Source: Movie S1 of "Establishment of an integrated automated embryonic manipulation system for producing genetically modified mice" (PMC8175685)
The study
The authors build hardware and software intended to inject solution into the pronucleus of mouse zygotes without manual control. Image analysis of the camera picture steers motorised pipettes, the sample stage, a holding-pressure pump and an injector. Zygotes in the study came from in vitro fertilisation of BDF1 mice and were vitrified at the pronuclear stage, then warmed 1 h before use.

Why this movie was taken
It shows the system at work on zygotes in a drop of M2 medium under oil. The view is a single greyscale transmitted-light panel from an inverted microscope, with no fluorescent marker. The wide pipette at left is the holding pipette (outer diameter 100 µm, inner 40 µm); the fine one at right is the injection pipette (opening 1 µm). Yellow text on the frames names steps of the procedure. The software uses the nucleolus to locate the pronucleus. The injected solution, pressure, injection time, frame interval and playback speed are not stated for this movie; there is no scale bar or clock in the frames seen.

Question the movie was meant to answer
How do the pipettes and zygote move under software control, and how do the zygote and its pronucleus respond?

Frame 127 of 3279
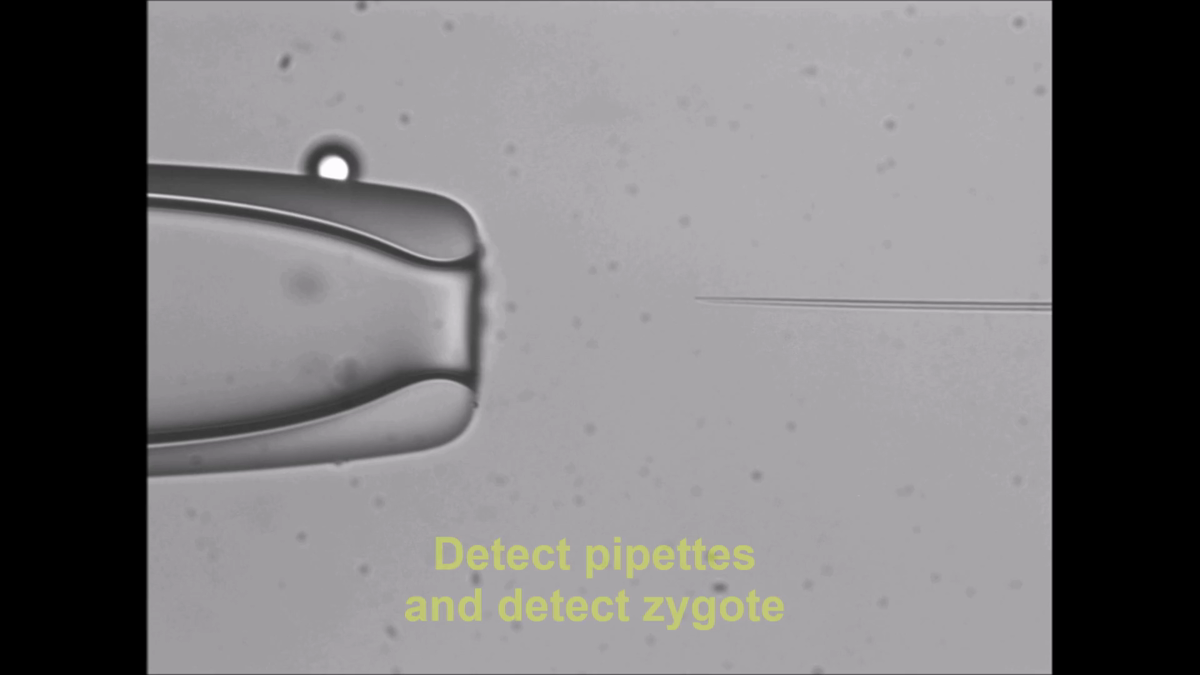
The mouse zygote, the cell this system is built to inject, is not yet in view. At the pronuclear stage it is normally a sphere roughly 80 µm across, inside a glycoprotein shell, the zona pellucida, with polar bodies in the space beneath. Sperm and egg genomes still sit in separate pronuclei, each a membrane-bound nucleus with dense nucleolus precursor bodies. Those bodies stand out from the clear nucleoplasm in transmitted light, so the software can use one to find its pronucleus.

To deliver solution there, the injection pipette must cross zona, plasma membrane, cytoplasm and nuclear envelope. The oocyte membrane is very compliant and often stretches ahead of a tip before giving way, so the experiment tests both whether the tip enters the pronucleus and whether the cell tolerates it.

For now only the apparatus waits in the medium. The holding pipette's 40 µm mouth is empty; it is narrower than a zygote, so gentle suction should grip the zona without drawing the cell in. The injection needle faces it across open medium, its tip roughly in line with the mouth. The caption says the system is detecting pipettes and zygote, and the small refractile sphere on the holding pipette is probably an oil droplet or bubble, being too small for a zygote.

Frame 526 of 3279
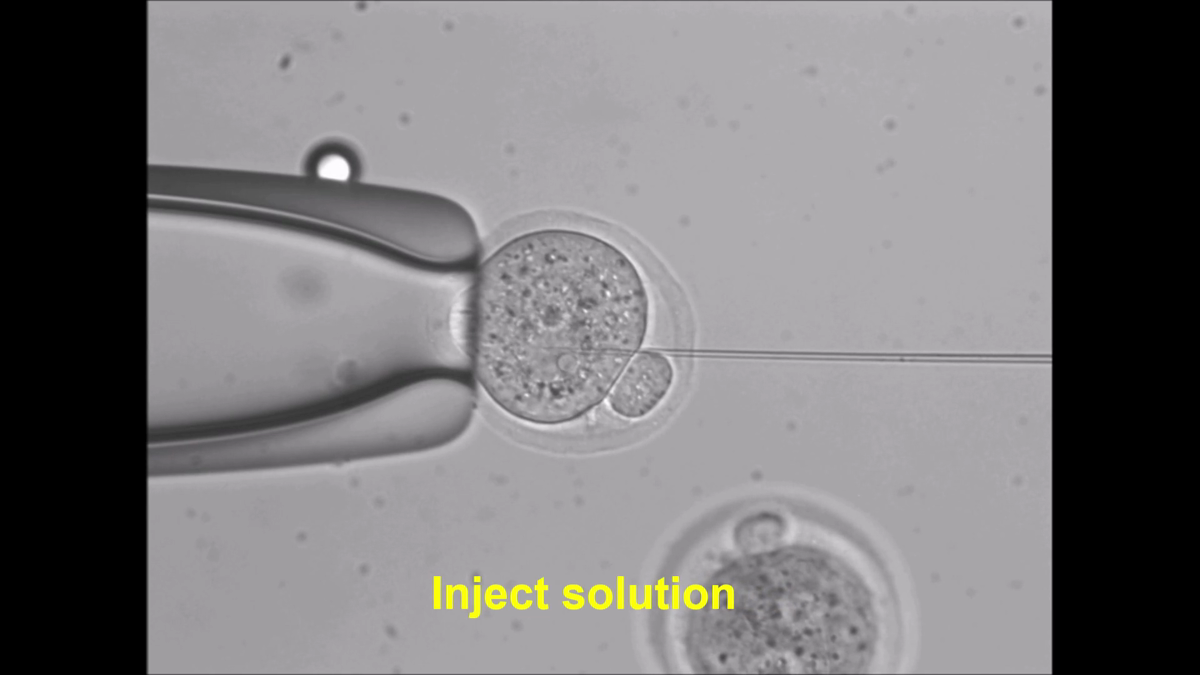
The zygote is now gripped by its zona and solution appears to be entering it. It first comes to the pipette mouth with its polar body overlapping the egg, leaves again, and returns turned so that the polar body sits in profile in the perivitelline space. A neighbour shifts at the same time, so outflow during pressure adjustment probably pushed both. As suction builds, the zona bulges into the mouth while the egg stays outside, as expected for a tough shell around a soft cell.

The needle flattens the zona and briefly squeezes the polar body toward the holding pipette; both spring back once the tip is through. The shaft pauses just inside the egg's outline with little dent. A deeper thrust then pushes the lower nucleolus about 4 µm toward the holding pipette and flattens it, while the central one stays put. With the needle held there, the granules spread outward from this site by up to about 0.7 µm, a smooth area opens and the nucleolus moves toward the needle side. Fluid swelling the pronucleus fits best, but its envelope is indistinct, so some may have entered the cytoplasm.

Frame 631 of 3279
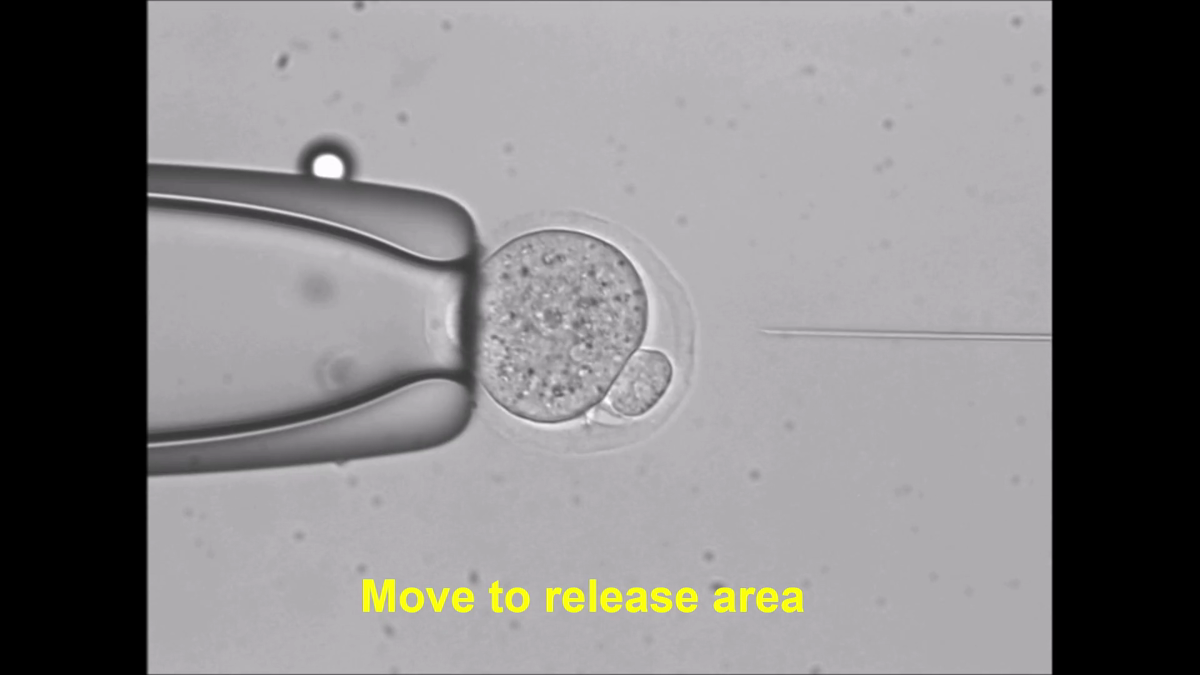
The zygote comes through needle withdrawal intact and keeps part of the swelling around the injected nucleolus. The outward spread of granules falls to roughly half its peak, partly while the needle is still in place, which fits elastic recoil and perhaps some back-leak. As the needle leaves, the lower nucleolus moves farther toward the polar body, ending about 9 µm from where it began. It may have clung to the glass or been carried by flow. A smooth, granule-poor area remains where it had been. This holds at two focal depths, each matched to the same depth before injection, so focus is not the cause. An enlarged pronucleus with its nucleolus pressed to one side explains this best, although no complete envelope is visible.

The egg stays round, with no leak, collapse or strand of nuclear material. If the membrane was pierced, it has held or resealed; in other animal cells, resealing of micron-sized wounds needs calcium-driven exocytosis (PMC3413670). Later lysis is still possible.

The held zygote then blurs while its neighbour stays sharp, so it was probably lifted clear of the dish before the stage moved. It returns to focus with the polar body in place, so suction prevented rolling.

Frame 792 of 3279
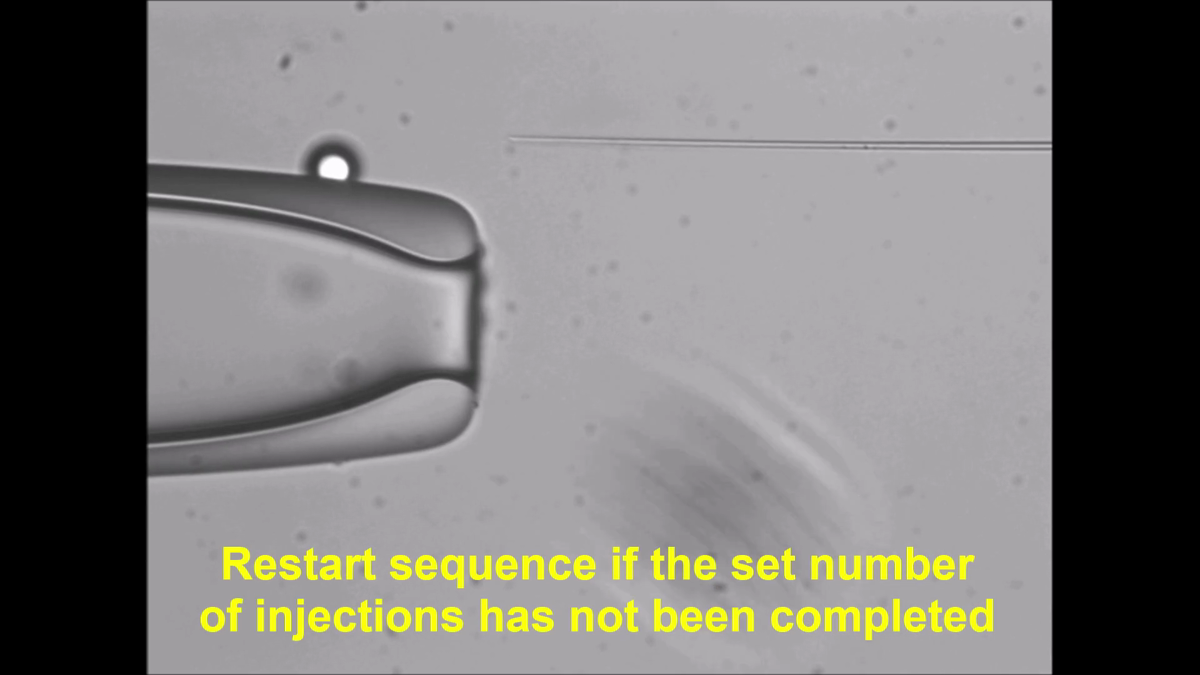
The first zygote is let go with its shape unchanged. As suction is relieved, the zona bulge slips back out of the pipette mouth, and the egg sits slightly farther from the glass, still round and granular with its polar body in place. The quick recovery fits an elastic glycoprotein shell that took the holding load and kept the cell itself from being drawn in. The central nucleolus has kept its place, and the injected one still lies displaced toward the polar body, so that shift has not reversed. The egg is now at a different focus, so the swelling itself cannot be measured again.

The zygote then leaves the view, pushed off by outflow, carried by the stage, or both, so any later lysis would go unseen. While the empty holding pipette is still out of focus, another zygote with a small polar body comes into view. It closely resembles the neighbour that lay beside the first egg. Once the pipette is sharp again, a zygote sweeps up from the same side toward the mouth, so this is probably that neighbour and the next to be injected. Its internal streaks are motion blur, so its pronuclei cannot yet be judged.

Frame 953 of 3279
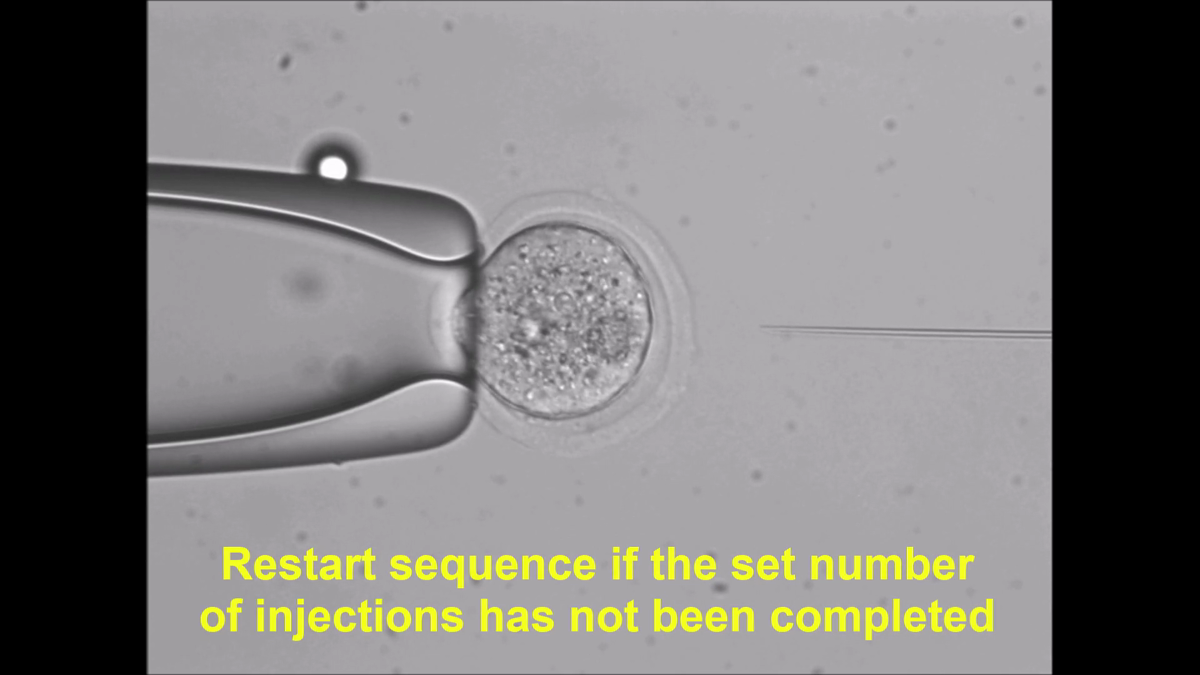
A second zygote, very probably the neighbour that was approaching, is now held by suction, and its soft egg yields more than the first one did. It reaches the pipette mouth, is swept off again, and a zygote is then brought back facing another way, as happened with the first egg; outflow during pressure adjustment is the likely cause. While it was away, a polar body showed in profile on the side toward the pipette.

On its return the zygote first rests against the mouth with almost no bulge. The zona then pushes into the opening and a small cap of the egg appears to follow, while the perivitelline space on the needle side widens slightly. Suction is probably pressing zona and egg together, and the membrane and its actin cortex deform without rupture. The rest of the outline stays round and sharp.

The cytoplasm is full of small refractile vesicles. A ring near the centre and a clear round body nearer the pipette are candidate nucleoli, but neither lies within a visible pronuclear envelope. No polar body now shows in profile; a dark granular patch on the needle side may be the polar body lying over the egg. The needle has lined up with the egg's middle but remains outside the zona.

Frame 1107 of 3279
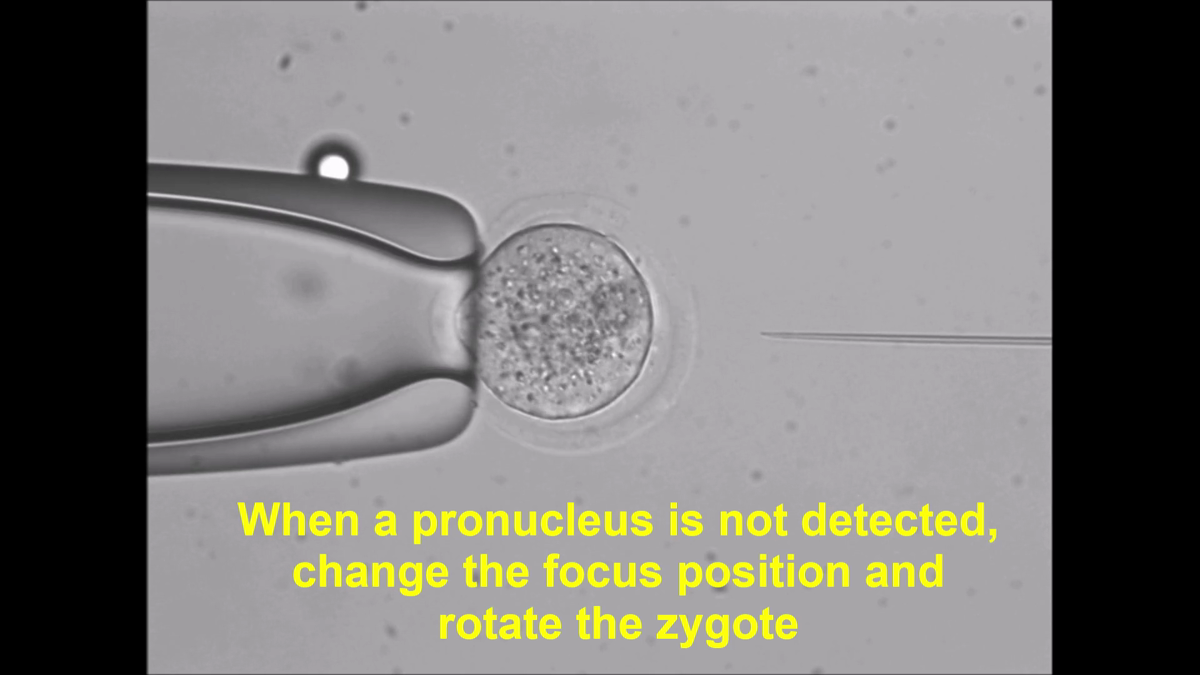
The second zygote turns against the pipette mouth, bringing different cytoplasm into view, because no pronucleus had been found, according to the caption. Suction eases and the zona bulge, with the small cap of egg, slips almost fully out of the mouth, while the needle, out of focus, lies low across the edge of the zona. The turn happens as the needle arrives there, which fits an off-centre push that rolls the cell, though contact itself is not clear. The clear body near the pipette vanishes and the dark granular patch shifts upward along the needle side, now looking like a rounded body with granules of its own. It could be the polar body lying over the egg, or crowded organelles. Some focus change may contribute, but the patch's sideways shift fits rotation better.

The bulge then returns as suction is restored, and the cell changes little afterward, with the needle again waiting outside. The zygote stays round and sharply outlined, so the zona and cortex deform and recover without visible rupture. A ring persists near the centre, but with no visible pronuclear envelope it remains only a candidate nucleolus.

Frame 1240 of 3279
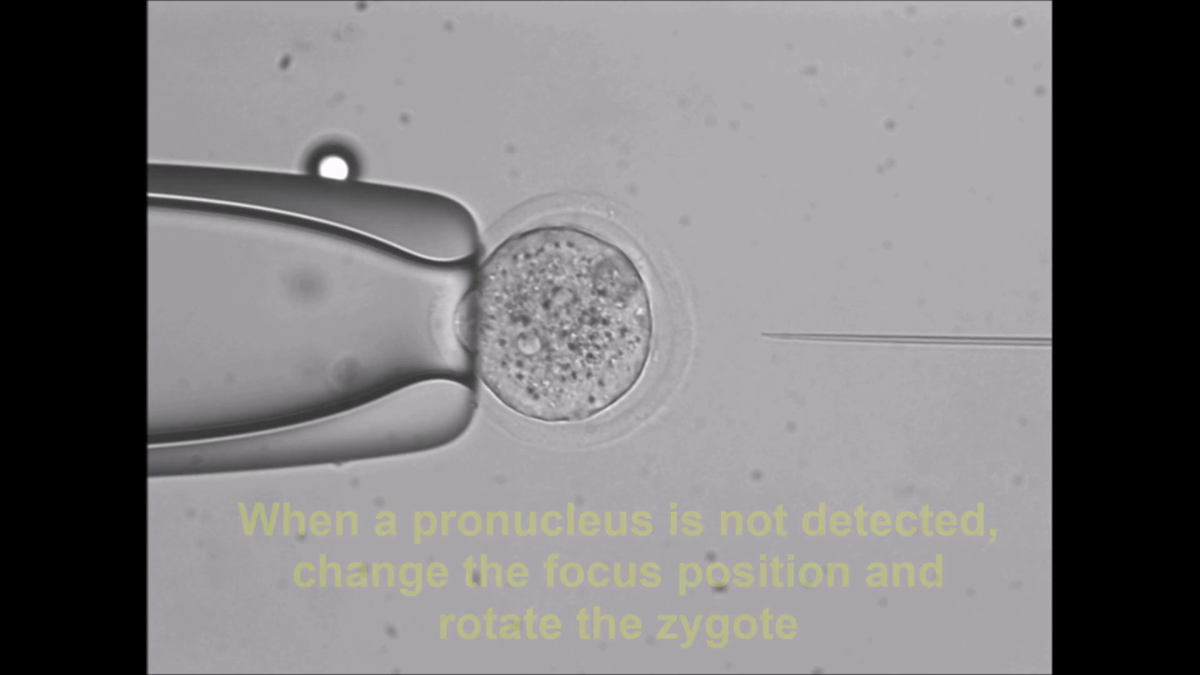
The second zygote is turned again, and this time a smooth, clear sphere comes into focus in the half nearer the pipette. As before, suction eases first and the zona bulge slips out of the mouth, freeing the egg while the out-of-focus needle lies low beside the zona. By the time the needle swings back, the granule pattern has changed and the patch on the needle side sits higher, now looking like a smoother oval. That shift favours rotation over refocusing alone, with the needle probably pushing the zona off-centre and the egg turning with it.

The clear sphere resembles a nucleolus precursor body, because it lacks the surrounding vesicles' granularity, but a vacuole or lipid droplet remains possible without a visible pronuclear envelope. The oval could be a pronucleus or an overlapping polar body.

Suction then draws the zona and a small cap of egg back in progressively. The egg remains round and sharply outlined, tolerating repeated loading, while the needle waits outside.

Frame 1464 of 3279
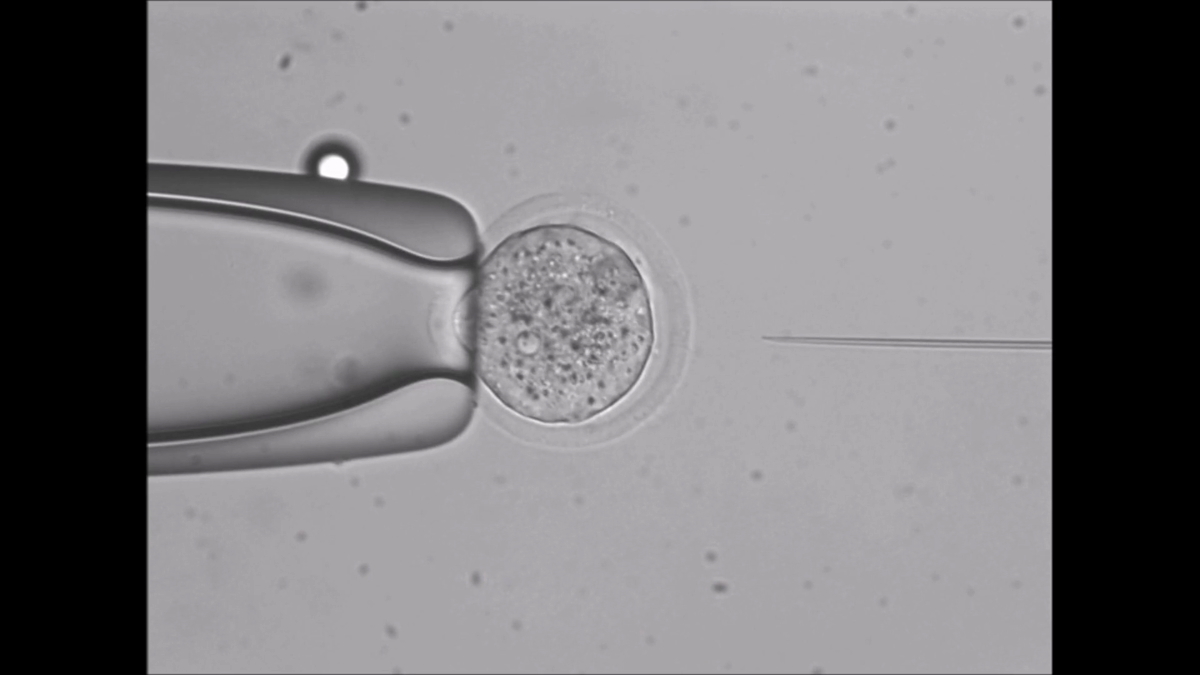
The second zygote takes the needle and stays intact, and its layers give way in turn. The needle rises into line with the clear sphere. Zona and egg surface are first pressed in together; then the zona springs back while the egg beneath it stays indented. A further thrust folds the egg surface into a deeper, broad dent as the tip reaches the sphere. The surface then rounds up while the shaft is still deep, so the membrane has probably broken and slid back along the glass, and the needle retracts partway only afterward. The thrust carries the sphere about 4 µm toward the holding pipette along with nearby cytoplasm, and it later returns.

With the needle then held still, granules spread outward around the sphere by up to about 0.7 µm, and roughly half of this remains afterward. Injected fluid probably causes this, supporting delivery near the target. Unlike in the first zygote, no smooth area opens and no envelope is visible, so fluid could lie in the cytoplasm instead of the pronucleus. The sphere's rim looks sharper but it is no larger.

During withdrawal the surface is drawn into a small point, probably because membrane or cortex clings to the shaft. A slight corner remains, with no visible leak or collapse.

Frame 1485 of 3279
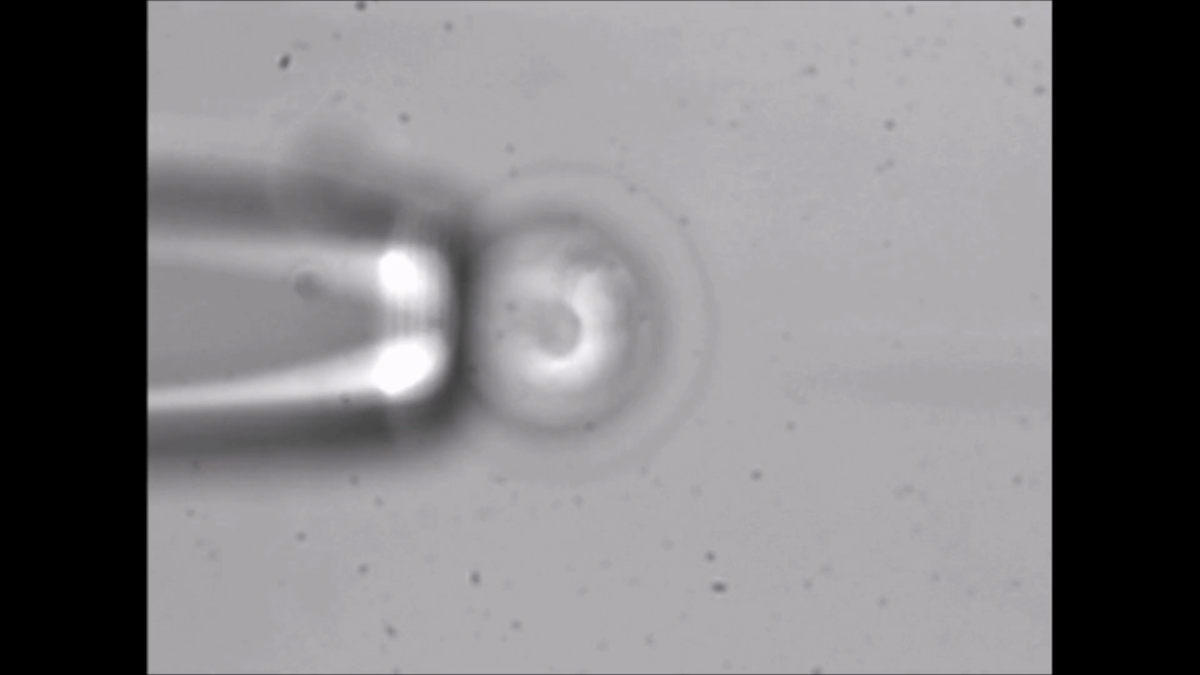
The injected zygote stays fixed to the holding pipette as both go out of focus together, so suction on the zona is still carrying the whole cell. The needle blurs at the same time. As with the first zygote, the held egg has probably been lifted off the dish before the stage moves, although a focus change would look similar. Most of the blur develops early, and the egg then hardly changes while the needle shifts to one side.

The bright crescent and dark centre that appear inside the egg are defocus effects, not an enlarged pronucleus. The cytoplasm is dense with protein and organelles, so it bends light more than the medium and acts as a lens. That lensing persists and the outline stays round within its zona, which argues against gross collapse soon after injection. A small leak, membrane resealing and the slight corner left at the entry site cannot be judged at this focus, nor can delivery to the pronucleus.

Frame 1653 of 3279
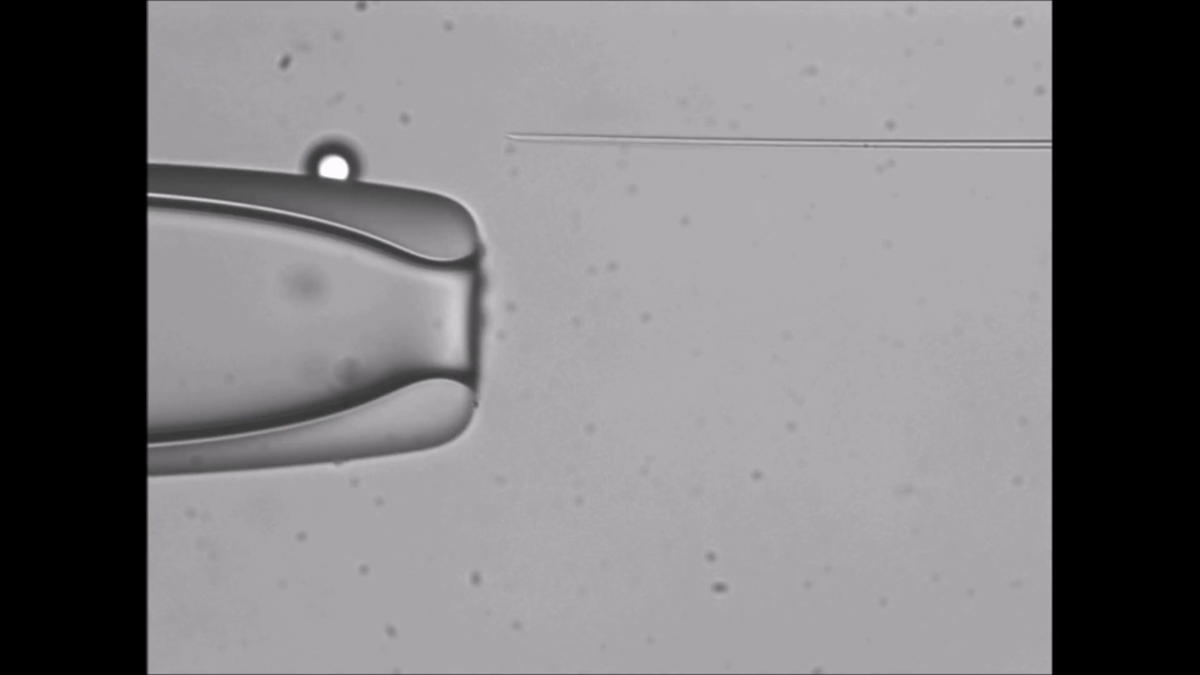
The second zygote is still intact when it returns to focus, and suction then lets it go. Its outline is round apart from the slight corner at the needle's entry site, which is as sharp just before release as it was right after withdrawal. The cortex or membrane there has therefore not relaxed during this time; cortex drawn out by the needle, or a patch formed as the membrane sealed, could hold the shape. The cytoplasm stays granular with no leak or collapse, so the membrane has held or resealed and gross lysis is ruled out so far. The clear sphere still sits near the pipette, with no visible pronuclear envelope or smooth area around it, so delivery into the pronucleus itself remains unproven.

The zona bulge eases as suction is relieved, then the egg leaves quickly. A blurred, streaked zygote beyond the mouth is probably this one, driven off by outflow or stage movement, but another egg lay at the field edge, so its identity is uncertain. Soft material at the empty rim shrinks later; it is probably adherent debris, and its source is unknown. With no zygote in view, later survival cannot be followed.

